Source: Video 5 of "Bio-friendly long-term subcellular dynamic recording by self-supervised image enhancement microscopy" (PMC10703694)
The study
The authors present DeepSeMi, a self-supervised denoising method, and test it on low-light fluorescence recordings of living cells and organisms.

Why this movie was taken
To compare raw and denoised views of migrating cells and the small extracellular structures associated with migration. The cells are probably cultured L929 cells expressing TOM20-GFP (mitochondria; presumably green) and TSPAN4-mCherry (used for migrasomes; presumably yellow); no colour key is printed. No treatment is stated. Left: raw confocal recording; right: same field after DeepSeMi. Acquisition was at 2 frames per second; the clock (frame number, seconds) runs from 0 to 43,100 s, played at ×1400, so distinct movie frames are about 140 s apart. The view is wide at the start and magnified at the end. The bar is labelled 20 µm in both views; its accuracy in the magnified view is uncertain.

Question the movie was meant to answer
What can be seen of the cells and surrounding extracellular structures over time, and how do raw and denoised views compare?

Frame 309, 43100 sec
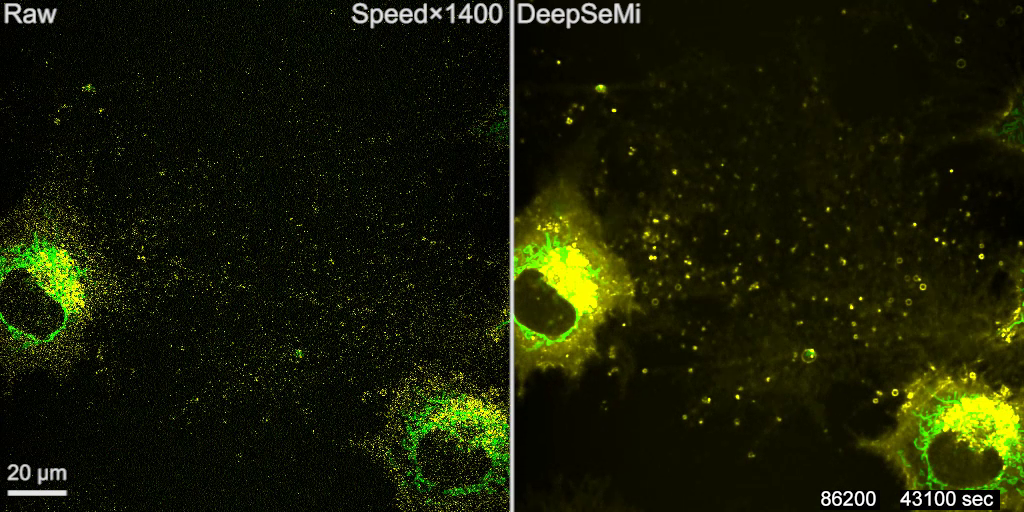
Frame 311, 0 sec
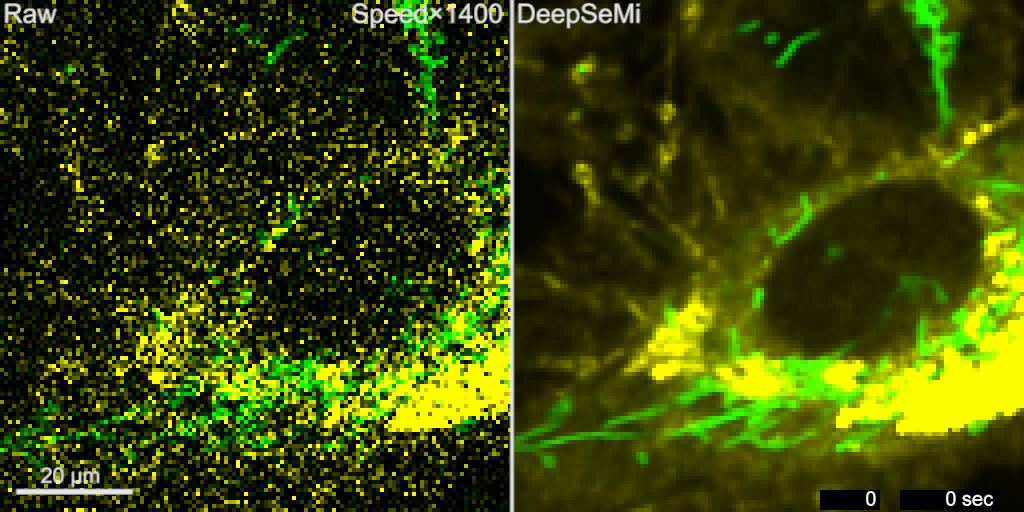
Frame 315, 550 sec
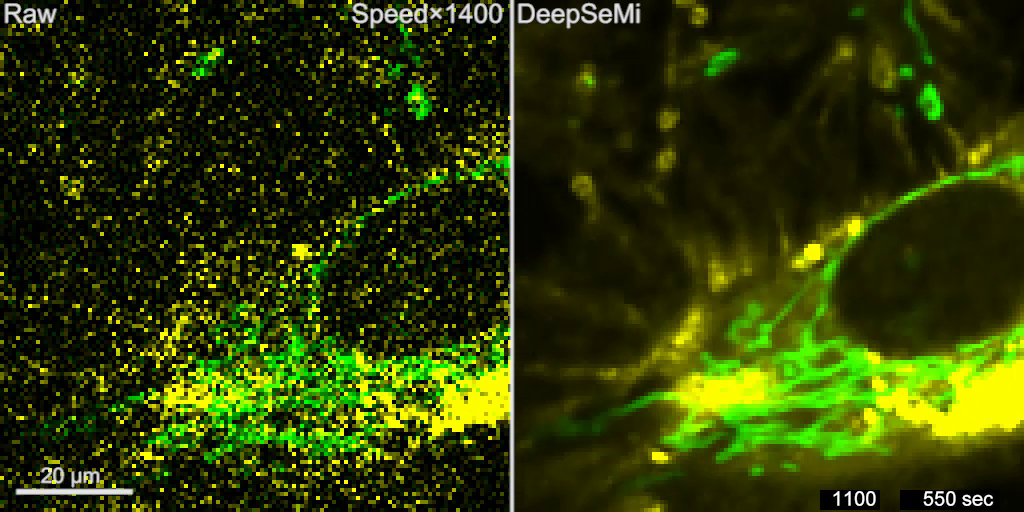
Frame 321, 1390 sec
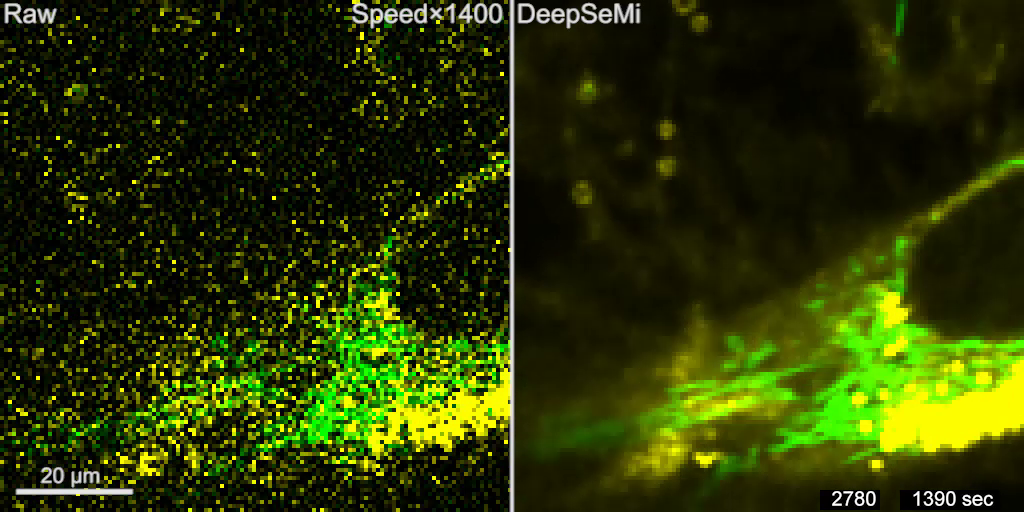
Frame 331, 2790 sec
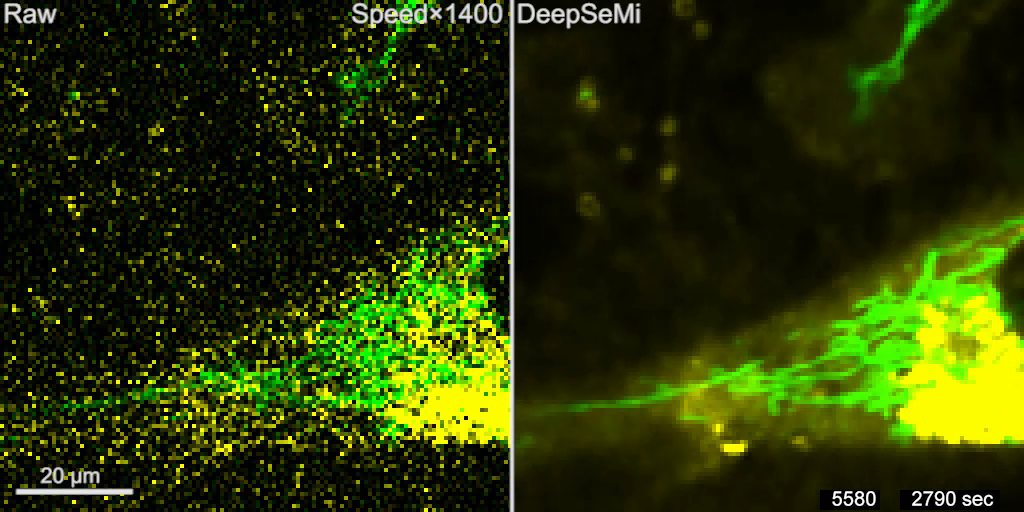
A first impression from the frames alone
A long-lived cell fragment balloons into a thin TSPAN4 shell within one sampling interval. Seen: after more than eight hours as a compact, changing body, the fragment is a hollow shell at 43,100 s, with a dim TOM20 patch, bright TSPAN4 spots on one side and two dots just outside. The notes record a filled body at 42,820 s. The older mitochondria-bearing body near the left cell does not change. Inference: osmotic control or cortical support fails abruptly, as in necrotic ballooning of whole cells, and the asymmetric spots may be unfolded membrane reserve or a stiffer tetraspanin-rich cap. A late, sudden failure suggests a threshold rather than gradual decay. Caveat: this is the last time point, where a temporal denoiser has no later frames to use.

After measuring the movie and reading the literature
A discarded cell fragment suddenly turns hollow
In one recording, one scrap of cell holding mitochondria, left behind by a migrating cell, changed shape for about nine hours and then, between two views 280 seconds apart, turned from filled to a hollow membrane shell; why is untested.

The cause of this event cannot be tested here: there is no permeability dye, no z-stack and no frame inside the 280 s gap. It is one fragment, in one movie, at one movie time point.

A crawling L929 cell left behind a strip of cytoplasm containing mitochondria. It gathered into a lump that changed shape for hours and later became compact. At 42,820 s it was still filled. At 43,100 s it is a round shell about 5 µm across, with a mitochondrial patch and two bright TSPAN4 spots to one side.

The shell is real. The raw panel has a ring with a dark core, a contrast that random placements of the same mask almost never gave. In 59 kept frames before it, from frame 501 on, the raw core/rim ratio stayed at 0.91 or more; at the end it is 0.51. The TOM20 signal falls below all 89 earlier frames measured. Forty-three neighbouring spots did not dim and sharpness did not change. The other mitochondria-bearing fragment stayed filled, so the count is 1 of 2. Fig. 4d,e shows the shell at a printed 723.0 min, although I matched it by eye only.

Several measurements go against the dramatic reading. Outlined area grew by only 19% and had been larger before, so 'balloons' is not supported. Soon after it formed, the same fragment was already partly hollow, with a lumen up to half as large in proportion as the final one, and it filled again. Raw TSPAN4 signal fell to half its recent level but only to its early level. The outside dots are not clearly new in raw data, and a rim I first saw at frame 617 is within earlier variation.

I still favour late loss of integrity of the abandoned cytoplasm, at about 45%. Rounding or rolling out of the single plane, or a reversible bleb in a sealed fragment, together are about as likely. Threshold failure, osmotic swelling, membrane reserve and a stiff tetraspanin cap are untested.

The authors chose this object to illustrate mitocytosis and arrow its hollow end, but the text and legend do not discuss it. Figures 5 and 6 do not show the event. They report fast terminal rupture of 51 ordinary migrasomes, the nearest known result. What is left as new is a measured description of one fragment that hollows while keeping its outline. Three other movies show no repeat, but none is a fair test. A side result: the magnified view's 20 µm bar is about twofold wrong.

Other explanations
1. Detachment, rounding or rolling, so that one confocal plane cuts a hollow part and contents leave the section: about 30%. For: no z-stack; both signals fall; the remaining bright part moves by several native px; partly hollow sections of the same fragment at frames 395-405. Against: 59 kept frames before the end never show it.
2. Reversible bleb or vacuole inflating in a still-sealed fragment: about 22%. For: off-centre contents, earlier lobes, the earlier partly hollow stage. Against: no lumen comparable to 0.40 was seen before; signal is lost.
3. Whole-field z-shift: about 1%; against it, 43 neighbours at median ratio 0.995 and unchanged sharpness.
4. Denoiser end-of-series artefact: about 1%. The raw frame has the ring and lacks the core. The Fig. 4 panel has a later printed time, but I compared it with frame 619 only by eye, so I do not count it as independent proof.
5. Engulfment or another vesicle passing: about 1%; no cell is near.

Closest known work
Nearest: PMC10703694 (source, opened), which pictures this very object and reports fast terminal rupture of 51 ordinary migrasomes. Left as new: only the description and measurement of one fragment that loses its filling while keeping its outline.
PMC11473597 (opened, keyword passages): left-behind migrasomes rupture or are engulfed; no hollowing of a mitochondria-filled fragment in passages returned.
PMC5752838 (opened, keyword passages): membrane rupture in necroptosis, pyroptosis and secondary necrosis; whole cells.
PMC8720079 (opened, keyword passages): secondary necrosis with dye measurements in L929sAhFas cells; induced, whole cells.
PMC11906356 (opened; keyword passages were mostly methods): abstract describes large nucleus-free blebbing bodies with mitochondria; nothing on their end was returned.
PMC6288192 (opened, keyword passages): apoptotic bodies and lysis; no relevant imaging passage returned.
PMC9950420, PMC11900186: abstracts only; swelling of retraction fibres at migrasome birth.

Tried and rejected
Denoiser end artefact. Focus or drift. Change common to mitochondria-bearing bodies. Large area expansion (not supported). My precursor at frame 617 (not beyond earlier variation). Outside dots as newly shed (not supported in raw). 'Never hollow before' (contradicted). Repeats in three other movies: none, none a fair test. Frame 618 was not decoded, so onset cannot be timed better.

